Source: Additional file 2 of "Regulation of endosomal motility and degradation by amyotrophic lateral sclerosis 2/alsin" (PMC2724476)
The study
The authors culture hippocampal neurons from newborn wild-type and ALS2-/- (alsin knockout) mice and test what alsin, a putative activator of the small GTPase Rab5, does in Rab5-dependent endosomal trafficking.

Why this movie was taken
It is the knockout recording in a set of five; the others show wild-type neurons, wild-type neurons with constitutively active Rab5Q, and knockout neurons given back ALS2 or a control vector. Live ALS2-/- hippocampal neurons express GFP-Rab5, which labels Rab5-associated (early) endosomes; the single channel is shown in grey, one panel. The text describes the wild-type recordings as dendrites; the type of process here is not stated separately. Widefield fluorescence, 60x objective. The paper says each movie covers 5 min (about 2 s per frame for 151 frames), but the methods also give 1 s intervals, so the exact interval is unsure. The scale bar is probably 10 µm, and the cell body probably lies to the left (both stated only for Additional file 1).

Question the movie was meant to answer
How do Rab5-labelled endosomes behave over time in neurons lacking alsin, in position, speed and direction?

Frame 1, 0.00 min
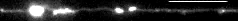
This thin process of an ALS2-/- hippocampal neuron carries early endosomes, which sort material taken up from the surface for recycling or degradation. GFP-Rab5 marks their membranes. Rab5 cycles between a GDP-bound form, held soluble by GDI, and a GTP-bound form on the membrane that recruits tethering and fusion effectors. In other cells, active Rab5 also helps link endosomes to microtubule motors, so kinesins and dynein can carry them along the process. Alsin is a putative Rab5 activator, so the movie asks whether endosomes without it still move normally, although other Rab5 activators could partly compensate.

At the start, Rab5 is concentrated in a few discrete places. Nearest the probable cell-body side lies a very strong accumulation, about 2.5 µm across if the bar is 10 µm, beside an elongated, uneven one that is probably several endosomes packed together. Two compact bodies sit about 2 µm apart further along, followed by only faint puncta. The largest signal could be one enlarged endosome or an unresolved cluster; saturation and blur exaggerate its size. The weak signal along the shaft probably combines soluble GFP-Rab5 with small vesicles. One frame cannot show which endosomes are moving, or whether these accumulations result from alsin loss.

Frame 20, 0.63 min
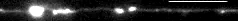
The large endosomes are not travelling along the process: over about 38 s the strong accumulation, the elongated cluster and the two compact bodies all keep their positions and spacing. In other neurons, motor-driven endosomes run at roughly 0.5 to 1 µm/s, so even a few seconds of sustained transport would have shifted them visibly. They are probably tethered, held by balanced opposing motors, or simply not engaged with motors. Missing Rab5 activation by alsin could contribute, but many early endosomes also pause in normal neurons, so this stillness alone does not show a defect.

The elongated cluster stays in place but its outline shifts: its end facing away from the probable cell body dims slightly early on, and the margin then fluctuates. Small endosomes may be jostling inside it, though saturation hides the interior. The faint puncta further along also hold position, and no moving carrier is resolved between the clusters.

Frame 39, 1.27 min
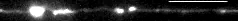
The endosomes remain held in place, so the stillness now spans about 76 s, if the frame timing is right. The strong accumulation, the elongated cluster and the pair of compact bodies show no net travel, and the pair neither fuses nor separates. Close neighbours with active Rab5 can tether and fuse, but this pair remains resolved as two bodies. That does not measure their Rab5 activity, since they may simply be out of reach of each other.

The small endosome at the far end, away from the probable cell body, only shifts back and forth by a few tenths of a micrometre. This fits a tethered organelle, or one briefly pulled by opposing motors, better than sustained transport. Its GFP-Rab5 signal flickers from frame to frame but is, on average, as strong as at the start, so Rab5 has not visibly left its membrane. A dimmer gap sets off the cluster's far part for a while around 0.8 to 1.0 min and then fills in again, which hints that bodies inside the cluster are shifting against each other.

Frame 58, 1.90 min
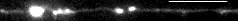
The packed endosomes of the elongated cluster are rearranging slightly without leaving it. From about 1.4 min its far part often stands out as a rounded body, and by 1.90 min dimmer necks partly separate two or three lobes. This strengthens the earlier reading of several endosomes crowded together, though one lobed endosome remains possible. No body breaks away, so fission is not shown. The end body nearest the strong accumulation leans sideways, most strongly near 1.5 min, and from about then a faint Rab5-positive extension continues outward from it. That could be a tubule drawn from the endosome, or a spine or side branch with the endosome sitting at its base.

The strong accumulation and the compact pair still have no net travel after nearly 2 min, which favours lasting anchorage or lack of motor engagement over a short pause. The small endosome at the far end starts to fade as a compact spot from about 1.7 min and looks more drawn out at 1.90 min, while the total signal around it hardly changes. A change in shape or focus therefore fits better than loss of Rab5. Whether lost alsin causes this stillness needs the wild-type and rescue recordings.

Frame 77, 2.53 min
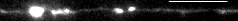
The end of the elongated cluster nearest the strong accumulation repositions locally. Until about 2.10 min its terminal body bulges to one side of the process, with a dim neck behind it. It then moves closer to the process axis, and by 2.40 min its edge has advanced roughly 0.3 µm toward the strong accumulation. It stays near there until about 2.53 min. At about 0.02 µm/s, this is far slower than a sustained motor run. A short tug on a tethered endosome, or rotation of a lobed one, would explain it. The faint sideways extension stays where it was while the body moves away, so it is probably a separate structure, such as a spine or side branch, rather than part of the moving endosome.

The neck just behind the end body brightens into a continuous bridge, but fusion is not shown, because overlap and saturation could join separate endosomes. The neck further along, before the far rounded body, keeps getting dimmer. A gap to the strong accumulation remains. That accumulation and the compact pair still do not travel. The far-end endosome looks compact once more near 2.2 min, then its spot fades to about half its opening strength. Anchored endosomes with limited local mobility remain the best reading.

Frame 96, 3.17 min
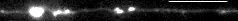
The end body of the elongated cluster swings back to the side of the process, undoing its earlier move toward the strong accumulation. Between 2.53 and 2.63 min its edge retreats by roughly 0.3 µm while the body bulges off-axis again, and it largely keeps that position through 3.17 min. A quick shift followed by about half a minute of holding suggests an endosome switching between two positions around an attachment, rather than starting a journey. A brief motor pull followed by recoil could do this, as could rotation of a lobed endosome. The return makes the earlier approach a local excursion, not a step toward fusion.

The compact body nearer the probable cell body looks notched by 3.07 to 3.17 min, as if made of two lobes. It may be two touching endosomes or one changing shape, and no piece separates. Its neighbour, the strong accumulation and the far-end endosome make no net travel, so these alsin-null endosomes still show local mobility without transport.

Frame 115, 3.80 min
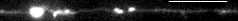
The end body of the elongated cluster stays parked to the side of the process, so its swing back has now held for over a minute. It even leans slightly further out, and the faint sideways extension at its base brightens again. This supports an endosome that settles at an attachment, perhaps the mouth of a spine or side branch, rather than one starting a run. The middle of the cluster keeps losing signal, as it has since about 1.5 to 2 min, and by 3.80 min the off-axis body and the far rounded body stand out at either end of a thin, dim stretch. Separate endosomes sliding out of overlap, a lobed endosome turning, or Rab5 gradually leaving the middle bodies could explain this. Bleaching or focus may add to it. A dim bridge remains, so fission is not shown. The dimming is mainly next to the far body, not in the neck that brightened around 2.5 min, so it does not settle whether those two parts fused.

The notched compact body keeps its two lobes, most clearly near 3.2 to 3.5 min and less sharply by 3.80 min. They are becoming similar in brightness, and are probably two touching endosomes. Their line tilts slightly toward the process axis by 3.80 min, without separation. The strong accumulation, the other compact body and the far-end endosome make no net travel.

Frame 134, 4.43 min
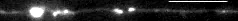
The endosomes remain anchored, so the lack of long-range transport now spans almost the whole recording. The strong accumulation and the far-end endosome hold their places, and the compact pair stays within a few tenths of a micrometre of where it began. The cluster's end body also stays to the side of the process, nearly two minutes after its swing back, although its sideways lean begins to ease near 4.4 min. A position held this long fits a stable attachment better than an endosome waiting briefly between motor runs.

Movement is confined to shape and small shifts. The centre of the cluster's far rounded body moves about 0.1 µm toward the end body around 3.9 min, goes back, and does so again by 4.43 min. Repeated small excursions that reverse fit jostling on a tether rather than directed steps. The dim bridge persists, so the cluster's parts have neither clearly fused nor separated. In the notched compact body the two lobes are now about equally bright, because the lobe away from the probable cell body has dimmed while the nearer one has gained signal. A slow turn of two touching endosomes, or a slight shift of the whole body, would explain this better than Rab5 leaving one lobe.

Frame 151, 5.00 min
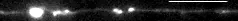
The early endosomes end the recording where they began: after the full 5 min, the strong accumulation, the cluster and both compact bodies show no long-range travel. The compact pair has crept at most about 0.2 µm toward the probable cell body, a drift under 0.001 µm/s that slight deformation of the process could produce. The cluster's far rounded body returns to its earlier place by 4.63 min, so its shift at 4.43 min was local jostling. The end body eases back almost to its starting offset, so even its long sideways lean was reversible. The two lobes of the notched compact body look slightly better separated from about 4.6 min, but they stay joined, so fission is not shown.

The related recordings make the stillness meaningful. In the wild-type one a bright endosome runs about 9 µm toward the cell body in roughly 30 s, and with ALS2 restored endosomes shift by one to three micrometres and some merge. Knockout endosomes with the control vector stay as still as these. A review citing this study reports excess, enlarged Rab5 endosomes with reduced motility in ALS2-/- neurons [PMC8773251]. Endosomes carrying constitutively active Rab5Q are also stationary, so excess Rab5 activity could favour tethering and crowding here, but alsin is itself a Rab5 activator, and this movie measures neither Rab5 activity nor cause.

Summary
Early endosomes in this alsin-null process stay anchored while changing shape locally. GFP-Rab5 marks their membranes; in other cells, active Rab5 recruits tethering and fusion effectors and helps couple endosomes to motors. The strong accumulation, elongated cluster and two compact bodies keep their places from 0.00 to 5.00 min, whereas sustained motor transport would displace them within seconds.

The cluster separates into lobes by 1.90 min, probably because several endosomes are crowded together. Its end body leans sideways near 1.5 min, moves about 0.3 µm toward the strong accumulation between 2.10 and 2.40 min, swings back by 2.63 min, then leans to the side until about 4.3 min before easing back. A faint sideways extension appears at its base from about 1.4 min and stays there when the body moves. The cluster's middle fades steadily from about 1.5 to 2 min, leaving the end body and far body joined by a dim bridge, so neither fusion nor fission is shown. One compact body becomes two-lobed from about 2.9 to 3.1 min without dividing. The small far-end endosome jitters in place, and its compact spot fades by about half between 1.7 and 2.6 min, probably through a change in shape or focus. Tethering, balanced motors or lack of motor engagement could each explain the anchorage.

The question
The movie answers this partly. In position, the resolved endosomes show no long-range travel: the frames at 0.00, 1.27, 2.53, 3.80 and 5.00 min show the same sites occupied, with at most about 0.2 µm of slow creep in the compact pair. By a criterion used for dendritic Rab5 endosomes elsewhere, more than 5 µm in 5 min [PMC6304382], none is mobile. In speed, sustained transport is essentially zero, and the clearest shift averages only about 0.02 to 0.04 µm/s. In direction, that shift reverses between 2.50 and 2.63 min, so it shows no sustained run toward or away from the cell body. Small, dim or fast carriers could be missed, and the frame interval is unsure.

The study's other recordings place this. A wild-type endosome runs about 9 µm toward the cell body at roughly 0.3 µm/s, if frames are 2 s apart, and endosomes move again, more slowly, with ALS2 restored. They stay still with the control vector. This supports alsin loss as the cause of the stillness, but with one process per condition it does not prove it. Rab5Q endosomes in wild-type neurons are equally still, so excess Rab5 activity is a candidate mechanism, though not one these movies measure.

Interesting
1. The cluster's end body appears to switch between two positions (2.10 to 2.63 min) beside a faint sideways extension that stays put. It may pivot on a tether at a spine or branch base. The movement and extension are fairly certain, their nature is not. Labelling microtubules, actin and membrane, then acutely inhibiting dynein or depolymerising actin, could separate these.

2. One compact body is a single elongated shape at 0.00 min but two-lobed from about 3 min, and its lobes become equally bright by about 4 min. It may be two touching endosomes turning into view, or one starting to divide. The lobes are fairly certain, fission is not. Super-resolution imaging, or bleaching one lobe's luminal cargo and watching for refilling, would test whether they are continuous.

3. Rab5 is concentrated at a few sites, with one very strong accumulation and long stretches nearly bare. The Rab5Q and vector-control recordings also show a few large, fixed sites. This could be an enlarged fused endosome, a packed cluster or overexpressed GFP-Rab5. The unevenness is certain, its origin is not. Correlative electron microscopy, endogenous Rab5 staining and fluorescence recovery after bleaching would help.

